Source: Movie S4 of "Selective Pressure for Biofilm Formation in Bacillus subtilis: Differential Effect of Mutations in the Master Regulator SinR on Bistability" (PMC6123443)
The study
Individual B. subtilis cells can express genes for motility or genes for biofilm matrix. The authors use microfluidic time-lapse microscopy of living cells, together with genetics and biochemistry, to study how this choice is controlled and what part the phosphodiesterase YmdB plays in it.

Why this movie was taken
It follows selected single cells of a ymdB deletion mutant (GP2551); a companion movie does the same for the wild type. Cells grow in LB medium at 37°C in a microfluidic chamber (80 by 90 µm). The flagellin gene hag is deleted so that cells cannot swim. Phase contrast is merged with two reporters: Phag-cfp (motility genes; apparently shown in blue) and PtapA-yfp (biofilm genes; display colour not stated). The file appears to join several clips, one tracked cell each, so time may restart between clips. The documented cell has a green frame, and a pink line marks its path (tracked with MicrobeJ). Images are 9 min apart, saved at 1 frame/s. No clock or scale bar is visible.

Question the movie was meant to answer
Does expression of the two reporters in individual ymdB mutant cells change over time, and if so, how?

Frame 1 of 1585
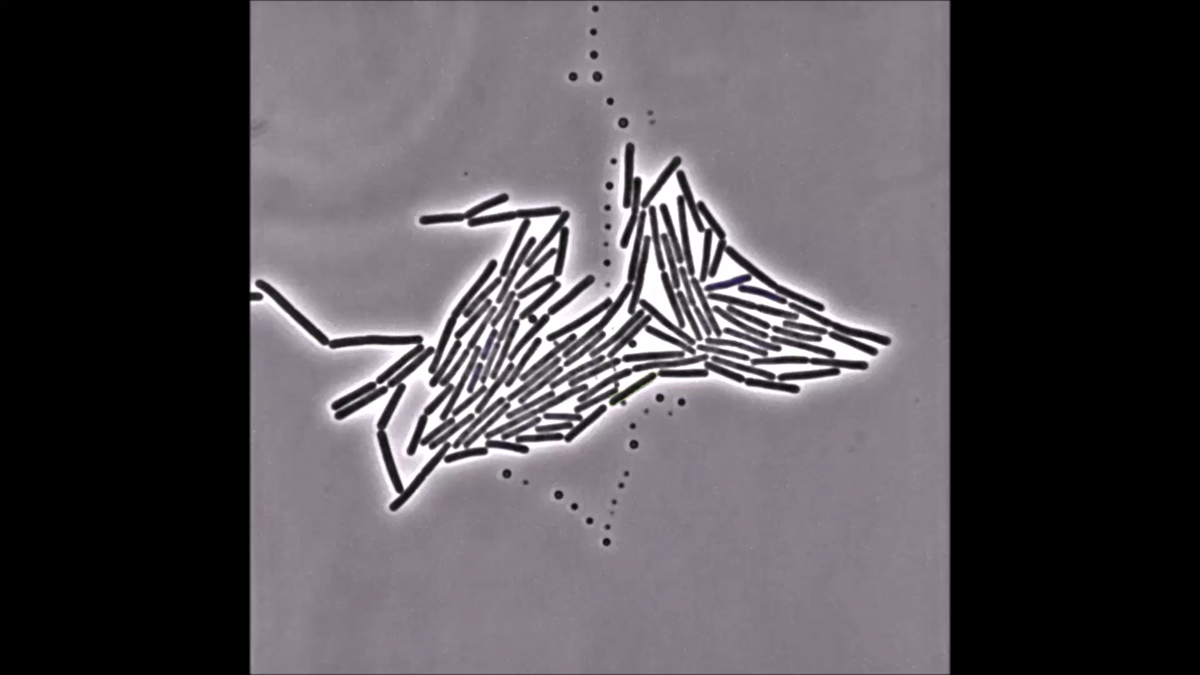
The system is a microcolony of *Bacillus subtilis* growing as a single layer in LB, where genetically identical cells can adopt different programmes. In work on the wild type, sigma factor SigD switches on motility genes, including flagellin (*hag*), while the repressor SinR holds the matrix operons, including *tapA*, off. When SlrR accumulates, it binds SinR, which frees the matrix genes and helps repress motility genes, so the two programmes tend to exclude each other. The phosphodiesterase YmdB is needed for normal biofilm formation, and bulk studies link its loss to low SlrR and high *hag* expression. With *ymdB* deleted, the movie asks whether single cells hold one state, switch, or stay silent. Because flagellin is missing, Phag-cfp reports the motility decision without cells swimming away.

The colony is already about a hundred rods, packed side by side in aligned bundles, with end-to-end files at the edge, as expected when dividing sisters stay next to each other. Most cells show neither reporter clearly. A few scattered rods carry weak Phag-cfp, and one at the lower margin has a distinct tint, possibly PtapA-yfp or the tracked-cell outline. Expression is therefore already uneven, but one frame cannot show whether these states last.

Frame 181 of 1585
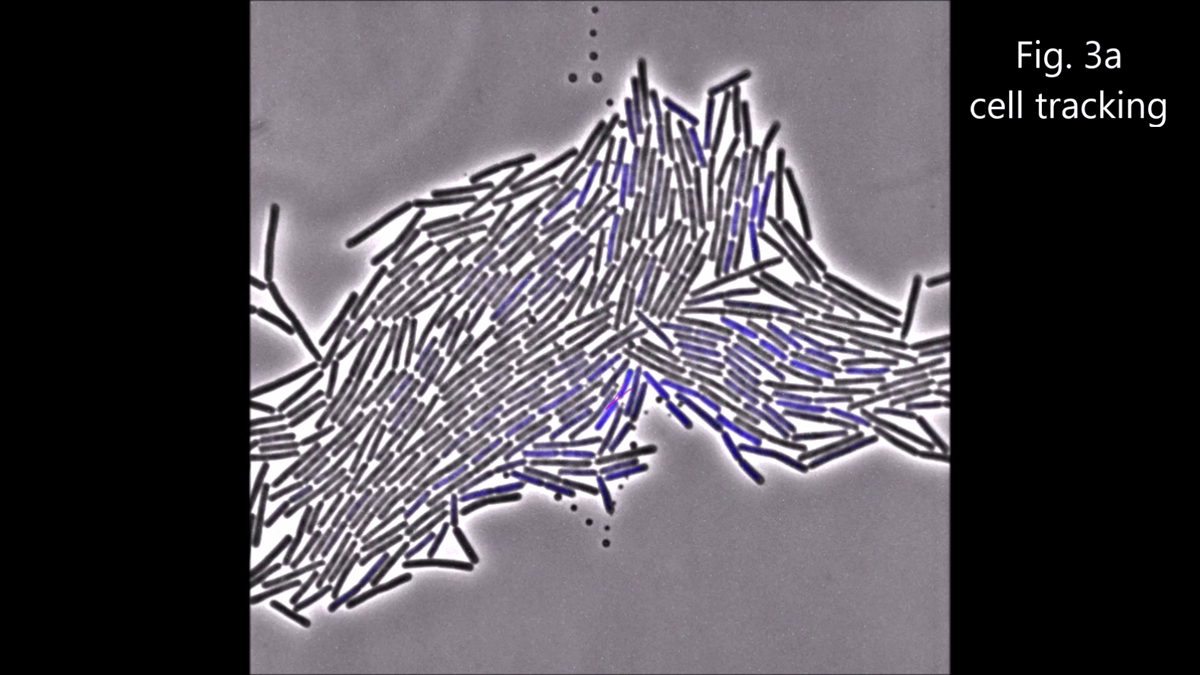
The microcolony is growing exponentially while a minority of its cells turn on the motility programme. The cells roughly triple in number in what is probably about 54 min (six images), still as one packed layer. The tracked cell at the lower margin starts with no clear reporter, gains Phag-cfp about halfway through, and by now it and its close neighbours are among the brightest. The tint I noted on it earlier was its tracking outline, not PtapA-yfp.

Growth and division dilute stable CFP, so brightening means *hag* promoter activity is outpacing dilution, probably because SigD activity has risen. The state also seems to pass through division: a weakly positive rod on the right side became an end-to-end positive pair, and its apparent descendants are brighter. Positive cells now lie in short files and clusters, as kin would, yet most of the colony stays dark, so losing YmdB does not force every cell into motility. No cell clearly shows PtapA-yfp, which fits low SlrR but cannot prove it.

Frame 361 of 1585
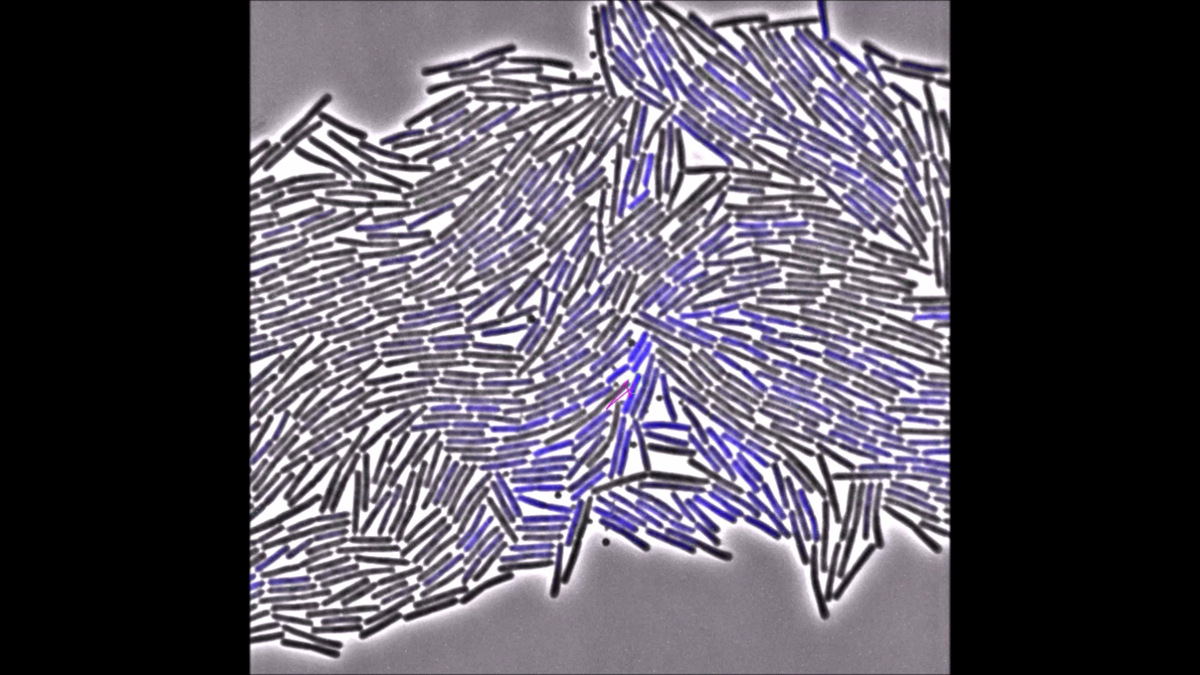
The motility programme is spreading through the mutant colony, partly by inheritance and partly by new activation. Over probably another 54 min, growth nearly fills the chamber view. Cells around the tracked lineage stay strongly Phag-cfp positive as they grow and divide, so *hag* transcription is keeping pace with dilution there, and their neighbourhood along the lower margin becomes a cluster of positive rods.

Elsewhere the change is mostly late. The bundle to the right shows little net gain at first, some of its rods even dimming. Then, in roughly the last two images, weak to moderate signal appears across it and in the upper right group, where few cells were positive. Many neighbours rising together suggests a shared cause, such as related cells reaching a SigD threshold or local crowding slowing dilution. Many cells on the left remain dark, arguing against a simple display shift. PtapA-yfp is still not clear: faint tints on a few rods resemble those in empty gaps.

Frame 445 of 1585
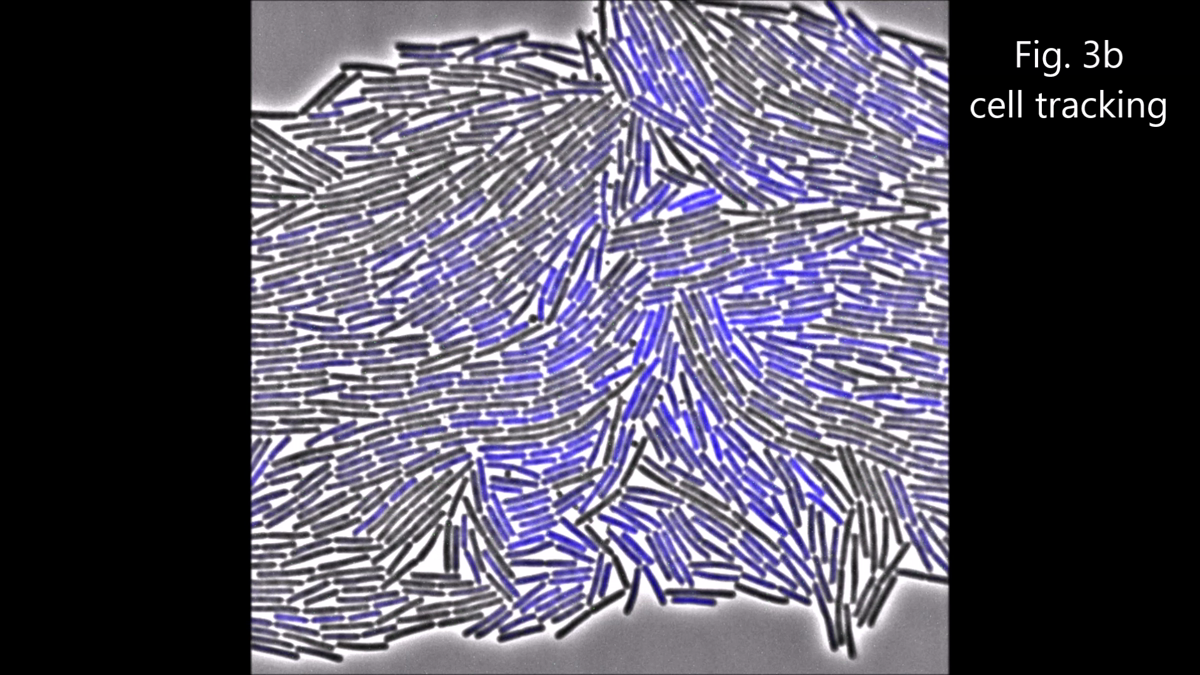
The motility state is deepening in lineages that already had it and reaching more of their neighbours, while other lineages stay off. Over three images (about 27 min), the rods keep dividing and push one another out of view. Phag-cfp rises most in the later part, when the fan of cells right of the tracked cluster goes from weak or patchy to strong. This gain during growth means *hag* promoter output is beating dilution, so SigD activity has probably increased in these cells.

A file of dark rods running down from the tip of the bright cluster grows throughout without lighting up, directly against positive files, and a bundle at the lower right margin also stays mostly dark. That weakens my suggestion of local crowding as the shared cause and favours inherited regulator levels, with each lineage crossing the threshold at its own time. PtapA-yfp remains undetectable, and no positive cell visibly switches toward matrix.

The first documented cell is still strongly Phag-cfp positive when its outline is last drawn, so its history is one of entering the motility programme and holding it through growth and division. The last image opens a second clip, which continues the same colony at the next time point with no cell marked yet.

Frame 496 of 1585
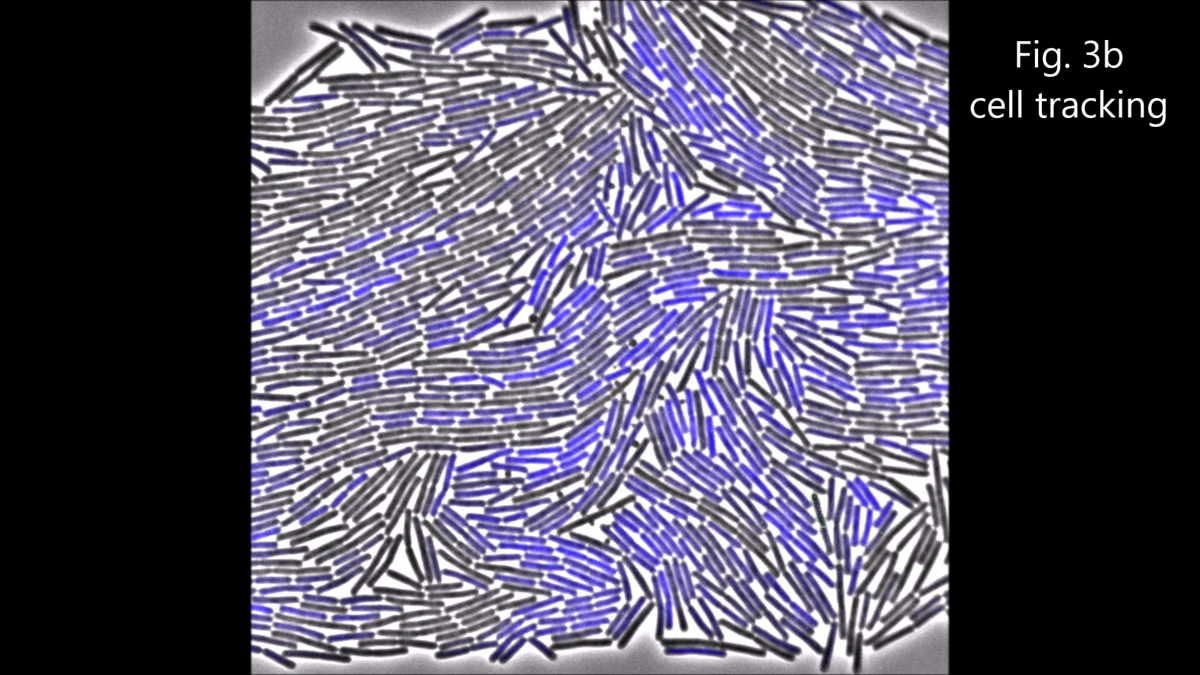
The colony keeps a mixed motility pattern as it grows, with some lineages gaining Phag-cfp while others lose it. Over two new images (about 18 min), the rods elongate, divide and push outward until they nearly fill the chamber. Files in the left-hand bundle brighten, whereas much of the fan that lit up earlier on the right becomes weaker and patchier. Where signal falls, *hag* promoter output has probably dropped below dilution by growth, so SigD activity may come in pulses of varying strength. This tempers my picture of steadily deepening expression.

The small group of bright rods near the lower right margin expands and stays positive beside dark neighbours, again suggesting that kin share a state.

A different cell is now documented: an outline marks a rod beside this group that shows little or no Phag-cfp. Inside the outline the rod carries a very faint speckle, the strongest of its kind anywhere in the colony. This may be the first PtapA-yfp, meaning that the matrix programme is just starting in a cell outside the motile state, but it is too close to background to be certain from this image.

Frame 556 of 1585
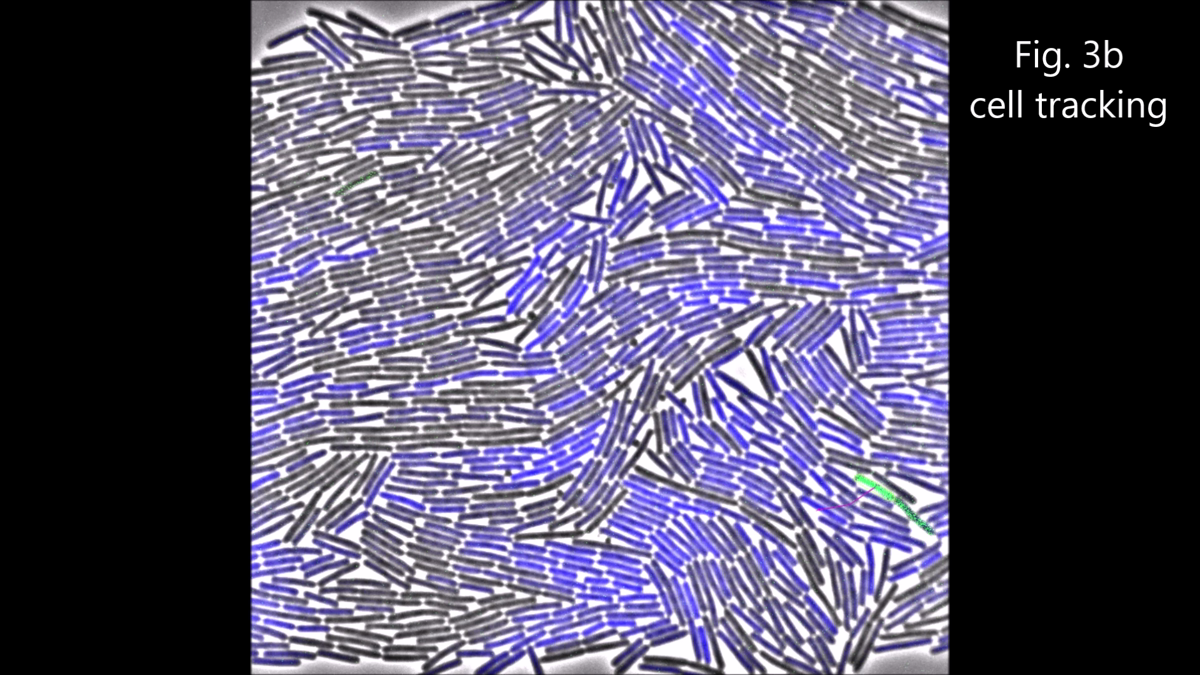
A few cells now turn on the matrix programme despite lacking YmdB. Over about 18 min, the rod marked beside the lower right cluster, together with the rod joined to its end, fills with signal. This is PtapA-yfp: it occupies the cell bodies, strengthens over time and is brighter in one rod than the other, unlike an outline. The faint speckle I noted inside the outline was therefore its first expression. A much fainter rod in the upper left bundle begins expressing too.

The pair entered from a dark state and shows at most weak Phag-cfp, well below most of its neighbours, and the upper left rod shows none, which fits mutually exclusive programmes. SlrR has probably risen enough here to tie up SinR and free *tapA*; the end-to-end pair could share that state by descent. In earlier bulk and population work *ymdB* mutants were described as expressing only the motility genes [PMC4879592], so these cells show that YmdB loss makes matrix activation rare, not impossible.

Meanwhile the stacked files near the right margin regain Phag-cfp as parts of the fan beside them fade, supporting fluctuating SigD output.

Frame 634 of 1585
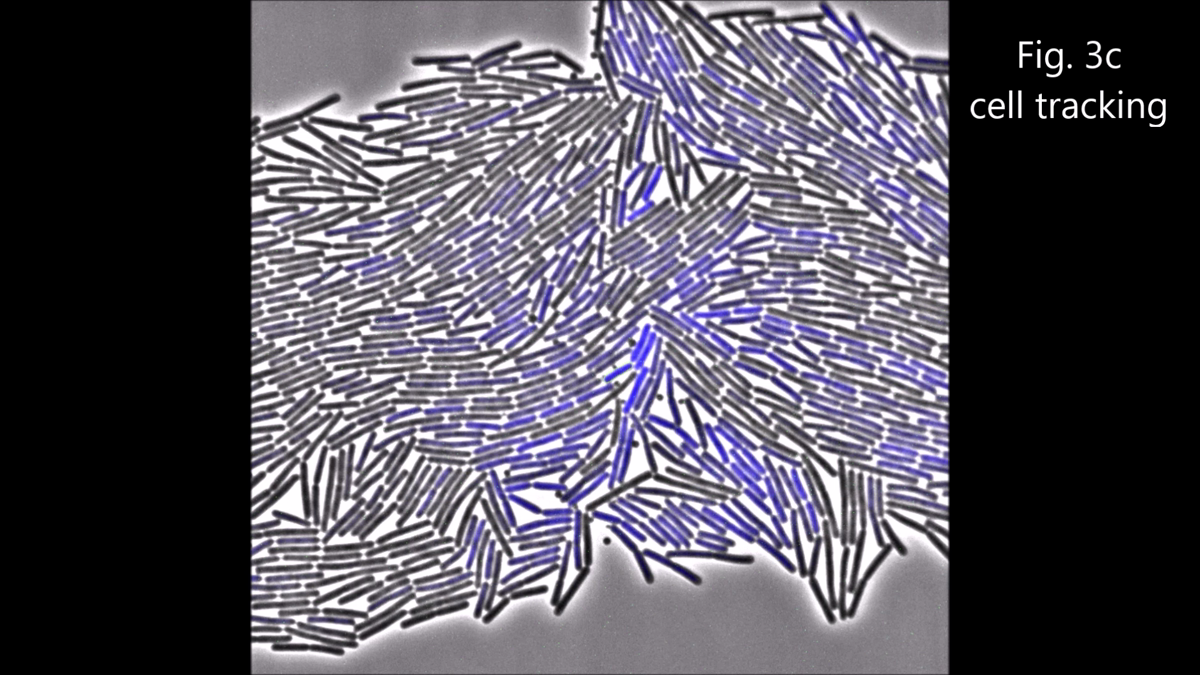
The matrix state persists in the rare *ymdB* mutant cell that entered it. Through the rest of its clip, the marked rod keeps strong PtapA-yfp as the expanding colony pushes it to the edge of view and its dimmer partner out of sight. SlrR probably still holds SinR there, although stable YFP could also outlast a brief promoter pulse. The faint upper left rod brightens as it is displaced, showing real *tapA* expression without Phag-cfp. Just before the clip ends, a Phag-cfp positive rod at the upper right gains a speckled second tint, probably also early PtapA-yfp.

A new clip then begins, and it rewinds the same colony by about 81 min, to images already shown in the first clip. The sudden drop in Phag-cfp is therefore not a switch-off, and what follows should not be counted as new events. Over one new image, the cells elongate and spread into open space. Most are dark or weakly Phag-cfp positive, while a short central file and the lower cluster remain brighter, consistent with kin sharing a motility state. No cell shows clear PtapA-yfp. The newly documented cell, outlined just left of the central file, is strongly Phag-cfp positive.

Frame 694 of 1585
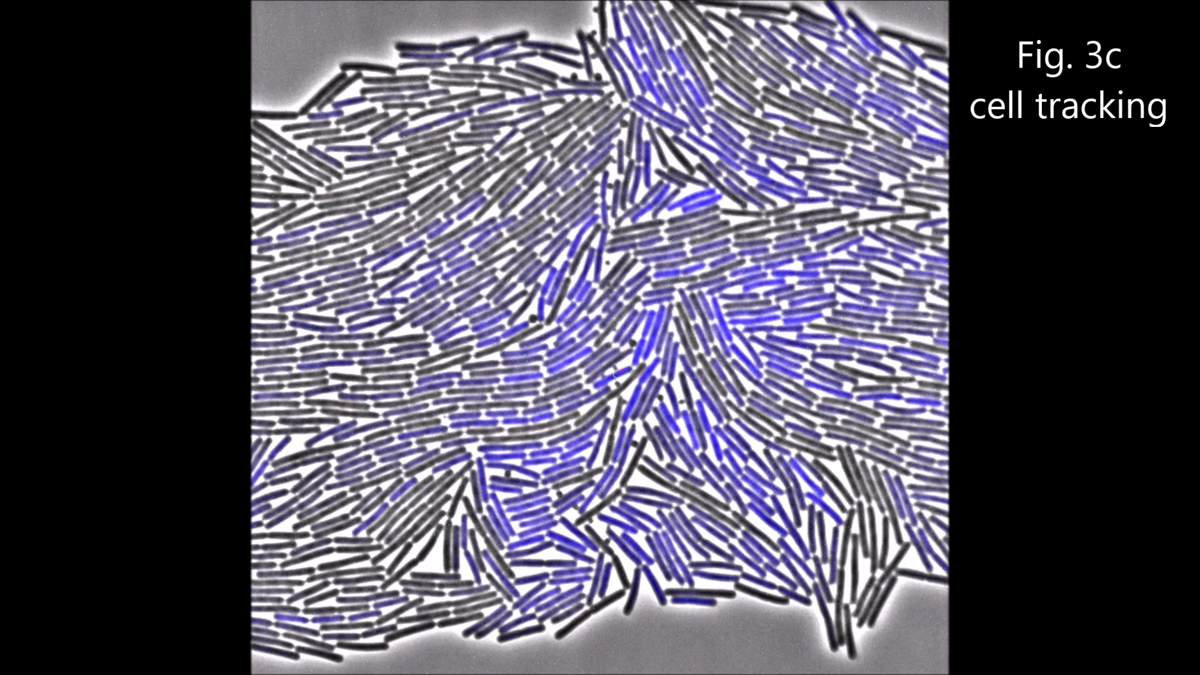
The motility programme is strengthening across much of this colony, with lineages entering and leaving peak expression at different times. Over about 18 min, the fan of cells right of the central file goes from patchy to mostly Phag-cfp positive, and the lower cluster brightens too. Because the rods are dividing and pushing one another outward, this rise requires *hag* output to exceed dilution, probably through increased SigD activity.

The central file starts brightest but becomes dimmer as its rods grow and divide, so its promoter output has probably slowed. Files of dark cells beside it, and many in the upper left and lower left bundles, remain off. This local contrast again favours lineage-specific regulator levels over a shared environmental trigger.

The documented rod, just left of the central file, stays as strongly Phag-cfp positive as it was at the start of its clip. Since it grows over these 18 min, its *hag* promoter must still be active enough to replace what growth dilutes. No cell shows clear PtapA-yfp.

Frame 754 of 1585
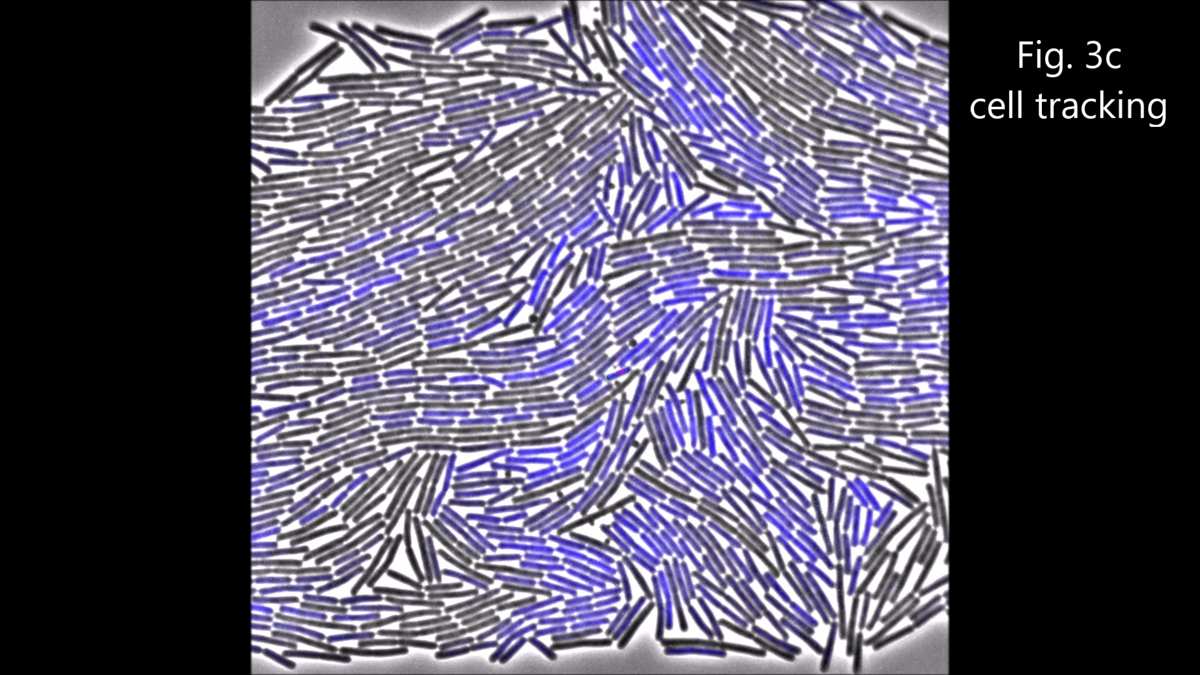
The motility programme keeps turning over between lineages while the colony as a whole stays mixed. Over two new images (about 18 min), the central file and the inner part of the fan to its right lose Phag-cfp as their rods elongate and divide, so *hag* output there has probably fallen below dilution. Meanwhile, files in the left-hand bundle rise from faint to moderate, and the lower left cluster expands while staying positive. These opposite trends under the same medium support pulses of SigD activity that lineages enter at different times.

A few bright rods beside the dark bundle at the lower right become a compact group of bright rods, and a bright end-to-end pair persists between dark files above the fan, both fitting inheritance through division.

The tracked rod stays clearly positive, down by only about a tenth. One dark rod near the bright lower right group carries a faint speckled tint, the strongest in the colony and not covered by an outline here. It is probably the first PtapA-yfp of the rod pair documented in the previous clip, seen again in this replay.

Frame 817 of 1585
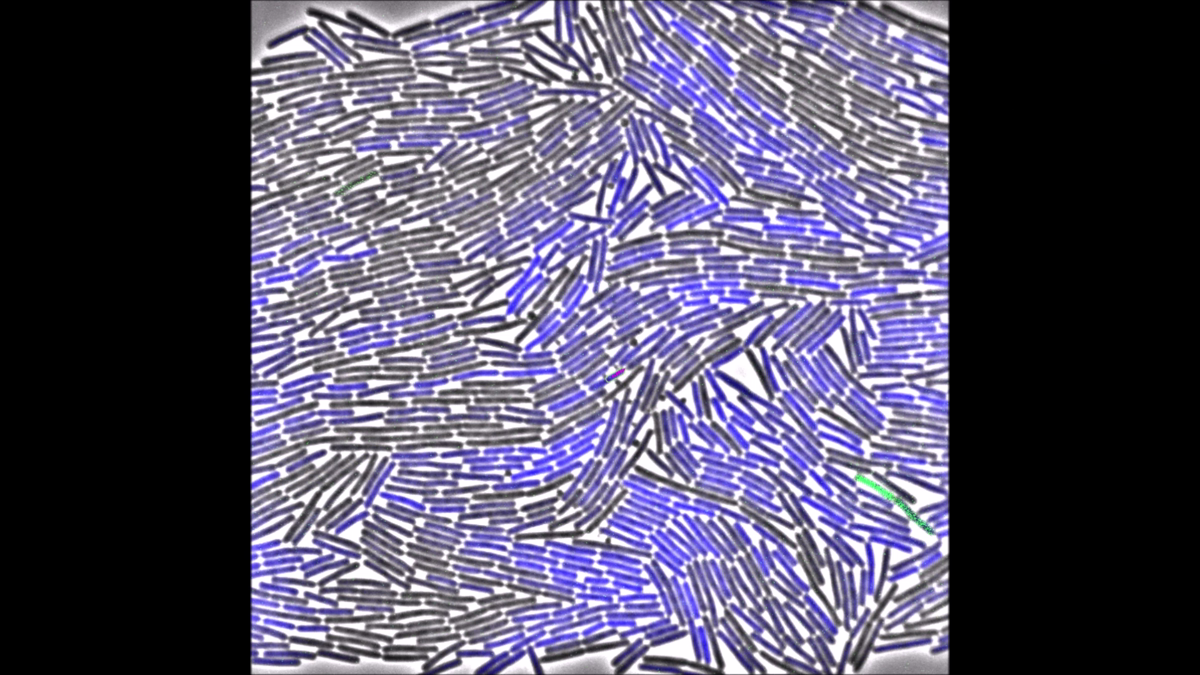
The matrix programme switches on in one short lineage while motility continues to turn over around it. The dark rod with the faint tint was indeed beginning PtapA-yfp expression. Over about 18 min, it and the rod joined to its end fill with signal, then become unequal, one bright and its partner dim. If they are sisters, they probably share a rise in SlrR that frees *tapA* from SinR, but differ in how strongly the switch commits. Both show at most weak Phag-cfp. A very faint rod in the upper left also gains signal.

These are the same images of the same colony as in the previous clip, with another cell documented, so this pair and the faint rod are one set of events seen twice, not independent repeats.

The stacked files near the right margin gain Phag-cfp while parts of the adjoining fan fade. The tracked rod begins to leave the motile state: it is still Phag-cfp positive, but its signal drops by about a quarter in 18 min without any matrix expression. That is close to what growth alone would remove, so its *hag* promoter has probably shut down or nearly so.

